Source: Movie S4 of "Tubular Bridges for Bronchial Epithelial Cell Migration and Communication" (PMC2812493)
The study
The authors grow primary human bronchial epithelial cells (EPs) alone or mixed with primary human aortic endothelial cells (ECs) or lung fibroblasts. They examine how epithelial cells and multi-layered epithelial groups ("EP islands") relate to each other physically, and test the influence of neighbouring cell types and inflammatory pathways.

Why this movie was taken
It is part of the live description of epithelial cell behaviour in EP/EC co-cultures. Cells were seeded at 2 EPs to 1 EC on gelatin-coated plastic; co-cultures used a 1:1 mix of epithelial and endothelial media with 5% serum. No drug treatment is mentioned for this movie. It is a single panel of time-lapse light microscopy (inverted microscope, 10x phase lens). There is no fluorescent marker, so colours do not report any molecule, and no label tells EPs from ECs. The printed clock runs from 0 h to 5.5 h; the interval between frames is not stated. Scale bar 50 µm.

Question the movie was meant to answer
How do epithelial cells in the co-culture change in shape and position relative to other epithelial cells over several hours?

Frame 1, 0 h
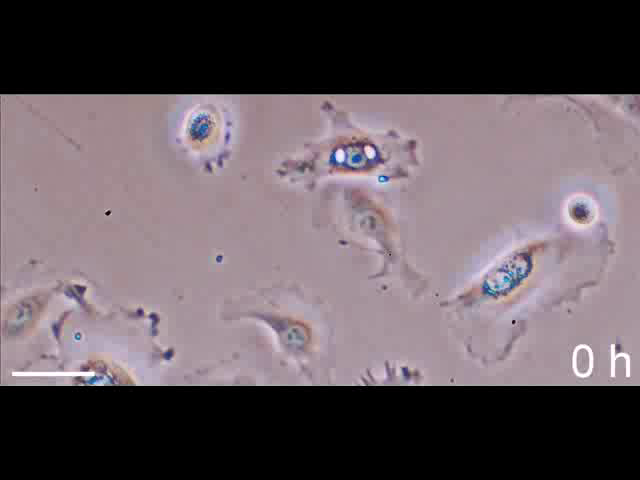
The culture mixes two primary human cell types that normally sit apart in the airway wall. Bronchial epithelial cells form a lining joined by E-cadherin junctions and anchored to matrix by integrins, while endothelial cells line vessels. On gelatin, either type can crawl by pushing out actin-driven lamellipodia, gripping the substrate and contracting the rear. When epithelial cells meet, adhesion and cortical tension usually decide whether they spread side by side, separate or pile up. The movie asks which of these they do with endothelial cells nearby.

At the start the cells are sparse, and most are single and spread, with no multi-layered island in view. A large cell with a granular, vesicle-rich body extends a broad, thin lamella with an irregular, probably ruffling edge, so it is well attached and likely motile. A small, round, phase-bright cell sits at the margin of that lamella; its strong halo means it is tall and little spread. It could be loosely attached, resting on its neighbour, entering mitosis or dying, and one frame cannot separate these. Another rounded cell keeps short peripheral projections, suggesting retraction or early spreading. Two spread cells nearby appear to touch. Shape alone does not securely identify epithelial or endothelial cells here.

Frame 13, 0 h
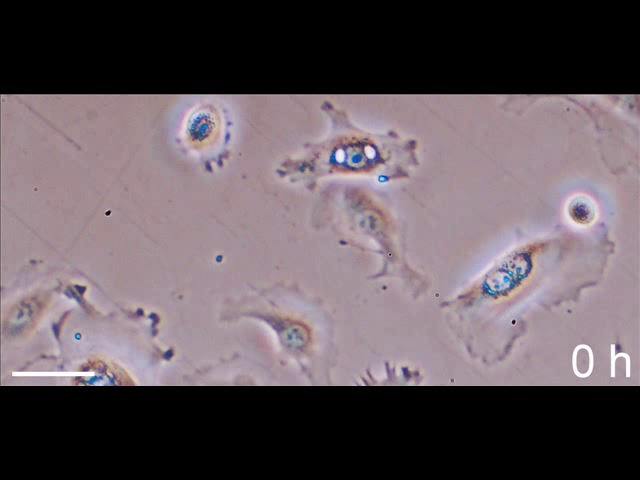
The cells show no change, with the clock still at 0 h. Every edge keeps its exact outline while only the image compression clears, and living lamellipodia normally ruffle within minutes, so this is probably one recorded moment held on screen. It says nothing about whether the cells are motile, and it gives the round cell no time to divide, bleb or spread, so its state stays open.

The held view does show a cell that has not yet chosen a direction. The cell with two bright vacuoles flanking its nucleus, one of the pair that appear to touch, puts out short, dark-tipped protrusions on several sides and has no single dominant front, as expected when adhesion and protrusion are spread around the margin. The two cells lie close, but phase contrast cannot show whether they have formed a cadherin junction or merely overlap.

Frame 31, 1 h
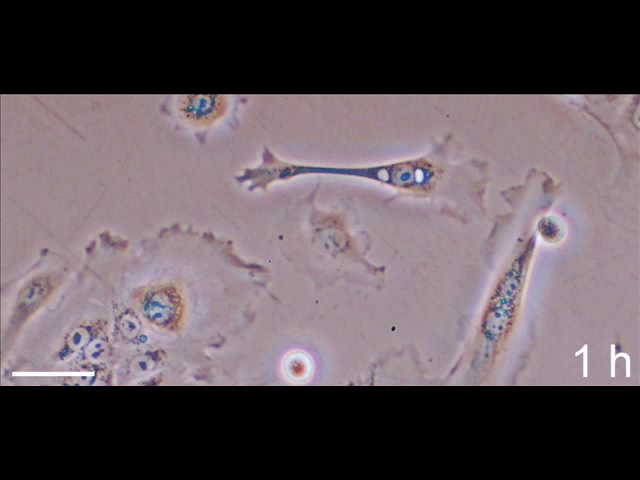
Over this hour the cells crawl and remodel. The vacuole-containing cell elongates from about 90 to 150 µm because its two ends move apart. The nucleated body, behind a broad lamella, travels roughly 35 µm one way, while the opposite end, with its own short protrusions, moves nearly 30 µm the other way. The cytoplasm between is drawn into a narrow waist. Two protruding ends pulling against each other would explain this better than one front dragging a fixed tail. The cell has also pulled clear of its former neighbour, so any contact between them was not lasting.

The large cell, which appears to hold two nuclei, narrows and swings its long axis, and the small round cell moves about 25 µm with its edge. That favours attachment over chance proximity, though its state stays unclear.

A widely spread cell with a fanned lamella, earlier just inside the field's edge, appears to have advanced about 50 µm, and closely grouped cells, probably epithelial, have entered beside it. A spread cell nearby is gone and a round, phase-bright one sits close to its place; rounding for mitosis or detachment, or a new arrival, are all possible.

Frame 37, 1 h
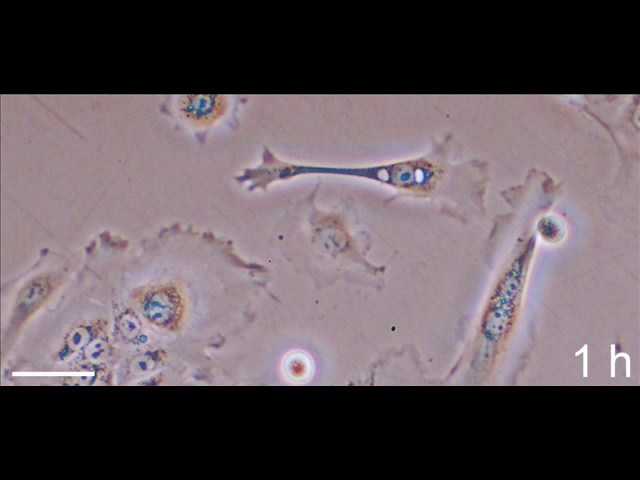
The cells show no measurable movement here: the stretched cell keeps its narrow strand and both spread ends, every lamella holds its outline, and both round cells stay round. Such complete stillness suggests that one recorded moment is again being held on screen, so it tells us nothing about motility.

The held view does show why the stretched cell is probably under tension. Its cytoplasm is drawn into a straight strand between the nucleated body, with its broad lamella, and a smaller end that grips the gelatin through several short, dark-tipped protrusions. This is the shape expected if actomyosin contraction is pulling inward against adhesions at both ends. The granules visible in the smaller end suggest that it holds more than a retracting membrane tail. A flat, well-spread cell beside it points a fine process toward the strand, but no contact is clear.

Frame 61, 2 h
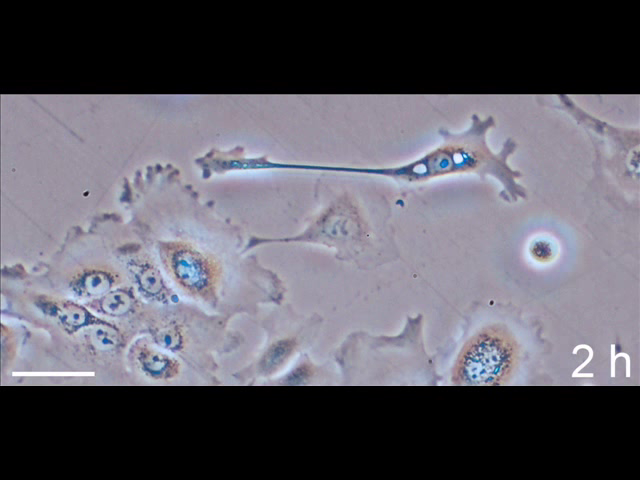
The vacuole-containing cell keeps pulling itself in two directions. Its nucleated body and its far end, with its own small ruffling lamella, each move about 25 µm in opposite directions, stretching the cell from about 150 to 200 µm and thinning the strand. Traction at both ends probably loads it.

The grouped cells, probably epithelial, shift about 30 µm in one direction and stay side by side, consistent with collective migration. The broad-lamella cell travels with them, its margin carrying regularly spaced ruffles or adhesive tips. The flat cell has narrowed into a triangle, with a process reaching that lamella's edge, where touching looks likely but not adhesion.

Where the second round cell stood, two small cells now lie side by side across a bright cleft. A spread cell, then a round one, then a close pair within two hours is the sequence expected of mitosis, so these are probably daughters, though no division was seen.

The large granular cell has apparently withdrawn and spread more compactly. The small round cell shifted only about 13 µm and is now alone, so any attachment between them was temporary.

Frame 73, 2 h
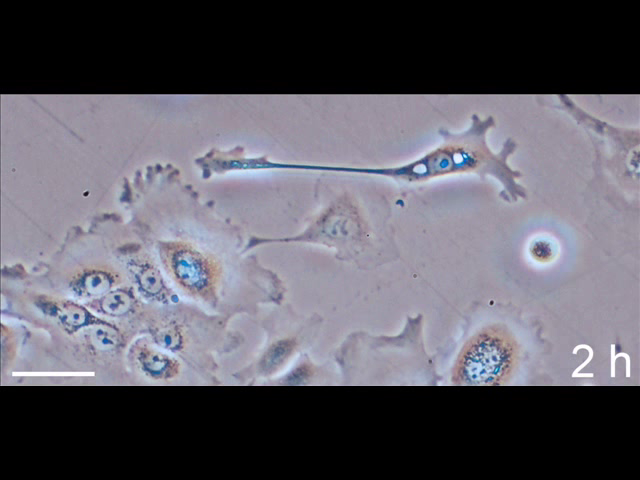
The cells show no change here: every lamella, the taut strand and the halo of the round cell keep their outlines. Since these cells moved tens of micrometres between the 1 h and 2 h views, this is probably the same recorded moment held on screen, so it says nothing new about motility or whether contact inhibits it.

The held view does clarify one meeting point. The triangular cell's process narrows, then flares into a small, dense foot at the margin of the broad-lamella cell. A flared tip suggests that the process is gripping something and is under tension, but the anchor could be gelatin beneath or beside the neighbour rather than a cadherin junction. The process could be an exploring protrusion or a trailing tail, and one view cannot separate them. If the two cells are joined, later movement of one should pull on the other.

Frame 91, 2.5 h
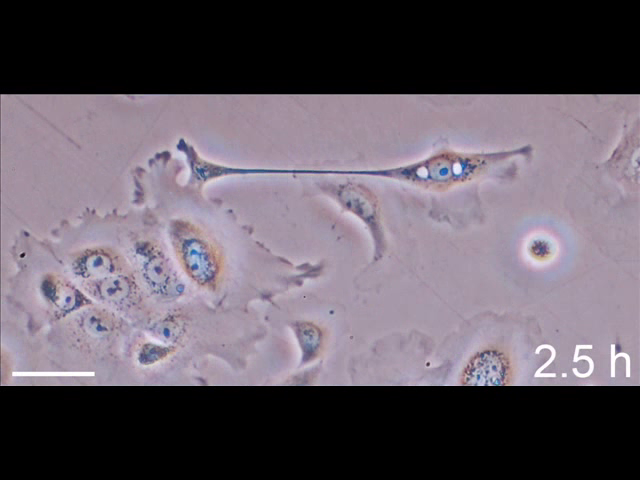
The stretched, vacuole-containing cell now meets the broad-lamella cell. Its far end has crept roughly 15 µm onward to the lamella, where the two margins abut or overlap, and has become a wedge-shaped foot. Its nucleus has barely moved, while the opposite front has lost its branched arms, leaving a pointed process and a thin, faint lamella. Traction at both ends is probably nearly balanced, holding the body in place as the cell lengthens to about 215 µm.

The triangular cell has let go of that same neighbour: its process is gone, its body has moved about 20 µm away, and a new tapering end points elsewhere. The broad-lamella cell did not visibly follow, which argues against a strong junction; instead its margin advanced roughly 30 µm at the farthest tip, into the vacated space, probably by Rac-driven actin assembly.

The closely grouped cells shift together by about 10–15 µm, keeping their neighbours, as expected for stable adhesion. One of the probable daughter cells has a clear crescent shape, with its partner at the edge of view. The small round cell has neither divided nor spread in this half hour.

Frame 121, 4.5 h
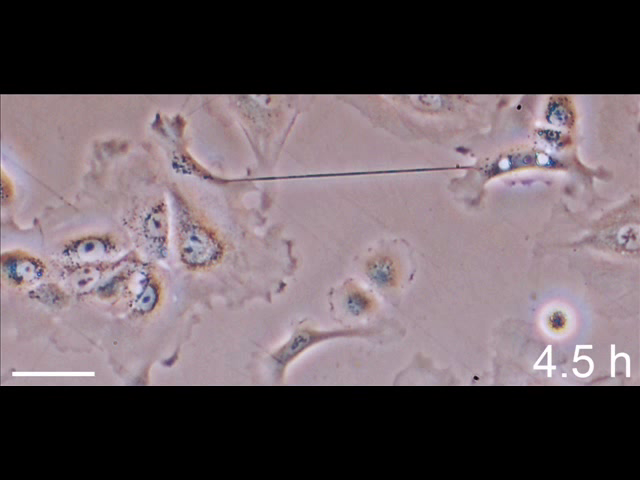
The stretched, vacuole-containing cell has become a bridge between two sets of cells. Over two hours it lengthens from about 215 to 275 µm, and its strand thins to a fibre. Its nucleated body has met one or two other cells and spans between adhesions with an arched free edge, as expected under contractile tension. Its far foot stays beside the broad-lamella cell. The body moved farther along the axis than the foot, so the near-balance I inferred did not last.

The grouped, probably epithelial cells pack closer, some nuclei now blurred or apparently overlapped. Crowding or early layering could explain this; phase contrast cannot separate them.

Scratches on the plastic show that the view itself shifted by nearly 40 µm. Allowing for that, the group and the stretched cell's far foot travelled together by 40–45 µm, while the round cell moved little and remains unspread. Where the former triangular cell should lie, two small, matching cells sit side by side with spreading rims, probably its daughters, though no division was seen.

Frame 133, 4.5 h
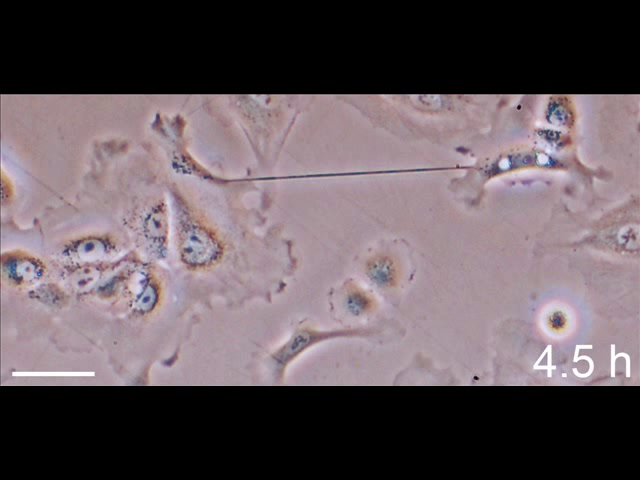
The cells show no change here: the strand, the lamellar margins and the round cell's halo all keep their outlines, so this is probably the same recorded moment held on screen and says nothing new about motility.

The held view does sharpen the reading of the small pair. Each cell has a compact, granular centre and a thin skirt whose dark, probably ruffling tips lie mainly on the side away from its partner, while a bright cleft separates the two bodies. Sister cells often respread this way after division, with protrusion favoured at the free edges, but two unrelated cells that met while spreading could look similar.

Position supports my link from this pair to the former triangular cell. Measured against the plastic, the pair lies about 20 µm from where that cell last was, whereas the tapered cell beside them lies about 60 µm away and nearer to the earlier probable daughters. With two hours unseen, this favours the link without proving it. The stretched cell's strand stays straight without sagging, as expected if it is still under tension.

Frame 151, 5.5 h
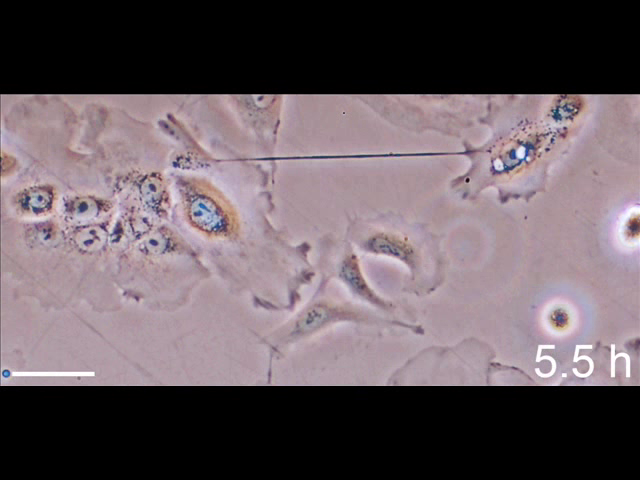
The probably epithelial group migrates as one sheet and tightens as it goes. Its nuclei move about 15–35 µm toward the stretched cell's far foot, so the rear catches up with the front, while the round cell hardly moves. Neighbours stay together and the nuclei now lie mostly side by side in sharp focus within a shared lamellar skirt, which weakens my suggestion of early layering. Adhesion with continued rearrangement is the likelier explanation. The broad-lamella cell moves less, about 13 µm, and a visible border still separates it from the group now crowding up behind it.

The stretched cell has stopped lengthening, yet its strand remains straight, still about 160 µm long, and neither end has let go. Its vacuole-containing body has relaxed from an arch into a spread, ruffling lamella against its neighbour, probably gaining new adhesions.

The small pair has flattened and elongated. The two cells now curve around an open gap close to the tapered cell, forming a loose cluster.

The spread cell near the right edge is gone and a round, phase-bright cell sits close to its place. Mitotic rounding would fit, as in the earlier spread–round–pair sequence; detachment or a new arrival remain possible.

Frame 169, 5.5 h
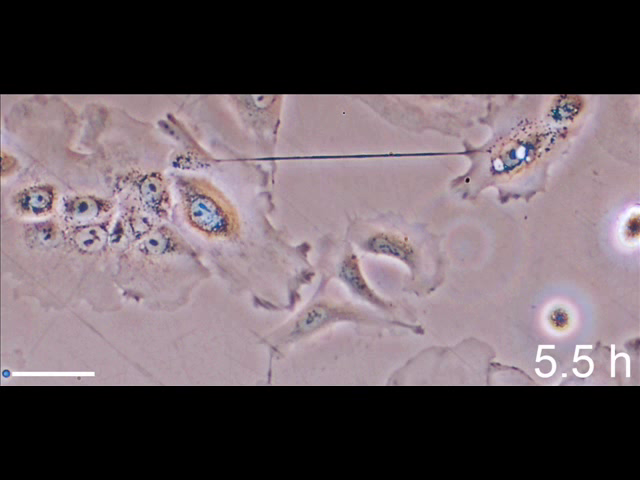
The cells show no change here. The group, the taut strand, every ruffled margin and both round cells keep their outlines, so this is probably the same recorded moment held on screen, and it cannot show whether migration or stretching has stopped.

The held view does show how the small pair is polarised. The edges facing the gap are smooth and concave, as expected where cortical actomyosin tension spans between adhesions. The upper cell's broad lamella, with its spiky and ruffled rim, lies on the opposite side. Protrusion therefore probably favours its outer edge, which fits sister cells moving apart or unrelated cells steering away after contact. The two bodies still converge at one narrow end, where contact is likely but a junction cannot be seen. A bright border separates much of the lower cell from the tapered cell, leaving contact between those two possible only near their tips.

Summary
Cells on gelatin move by balancing actin-driven protrusion, integrin grip, actomyosin contraction and adhesion to neighbours. At 0 h most were single. By 1 h the vacuole-containing cell had left its neighbour, and its two ends had moved in opposite directions, drawing the cytoplasm between into a strand. It lengthened from about 90 µm at 0 h to 155 µm (1 h), 200 µm (2 h) and 275 µm (4.5 h). By 4.5 h it bridged two sets of cells, its far foot beside the broad-lamella cell and group, its body against one or two others. By 5.5 h its total length was roughly 240 µm because the body had respread, while the strand stayed straight and about 160 µm long. Meanwhile a close group, probably epithelial, entered by 1 h and advanced together, staying in contact as its members rearranged; a broad-lamella cell travelled at its edge. Looser cells differed: one process reached that cell at 2 h and was gone by 2.5 h. Cells probably also divided: a spread cell at 0 h was replaced by a round one at 1 h and two side by side at 2 h, and a second pair at 4.5 h lay near a former single cell. The movie is six recorded moments, each held on screen, so events between them are unseen.

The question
The movie answers partly. Probable epithelial cells change in two ways. Grouped cells stay together while they travel and change neighbours, with nuclei close at 1 and 2 h, some blurred at 4.5 h, and mostly side by side at 5.5 h. This supports cohesive migration; it does not show stable layering. A single cell can also stretch into a long, taut bridge whose ends lie beside different cells. A companion movie of these co-cultures shows a similar strand joining two epithelial islands that contain vacuole-rich cells, so the stretched cell is probably epithelial. Here, however, the strand forms as one cell's ends move apart; the two sets of cells are not drawn together. Nothing labels the cells, the broad-lamella cell could be either type, the group entered already assembled, and without cultures lacking endothelial cells their influence cannot be judged.

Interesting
First, the far foot of the stretched cell shows granules but no visible nucleus, yet keeps protrusions and moved outward from the first hour. It may be a semi-independent second front. I am confident of the stretching, not the mechanism. Laser-cutting the strand would test tension by recoil; inhibiting myosin II would test whether contraction sustains it.

Second, the broad-lamella cell travels with the group across a visible border but moves less than most of it between 4.5 and 5.5 h, as the group packs up behind it. It might lead the group, be pushed by it, or simply follow the same cue. Confidence is low. Staining E-cadherin and VE-cadherin would identify it and any junction; ablating it would test leadership.

Third, a small round cell moved about 25 µm with the granular cell's edge in the first hour, little once alone, and stays unspread in every view. Another round cell was replaced by a pair within an hour. If the persistent one is a single cell, over five hours argues against ordinary mitosis and favours poor attachment, arrest or death. Confidence is moderate. Continuous tracking with viability, caspase and DNA dyes would separate these.

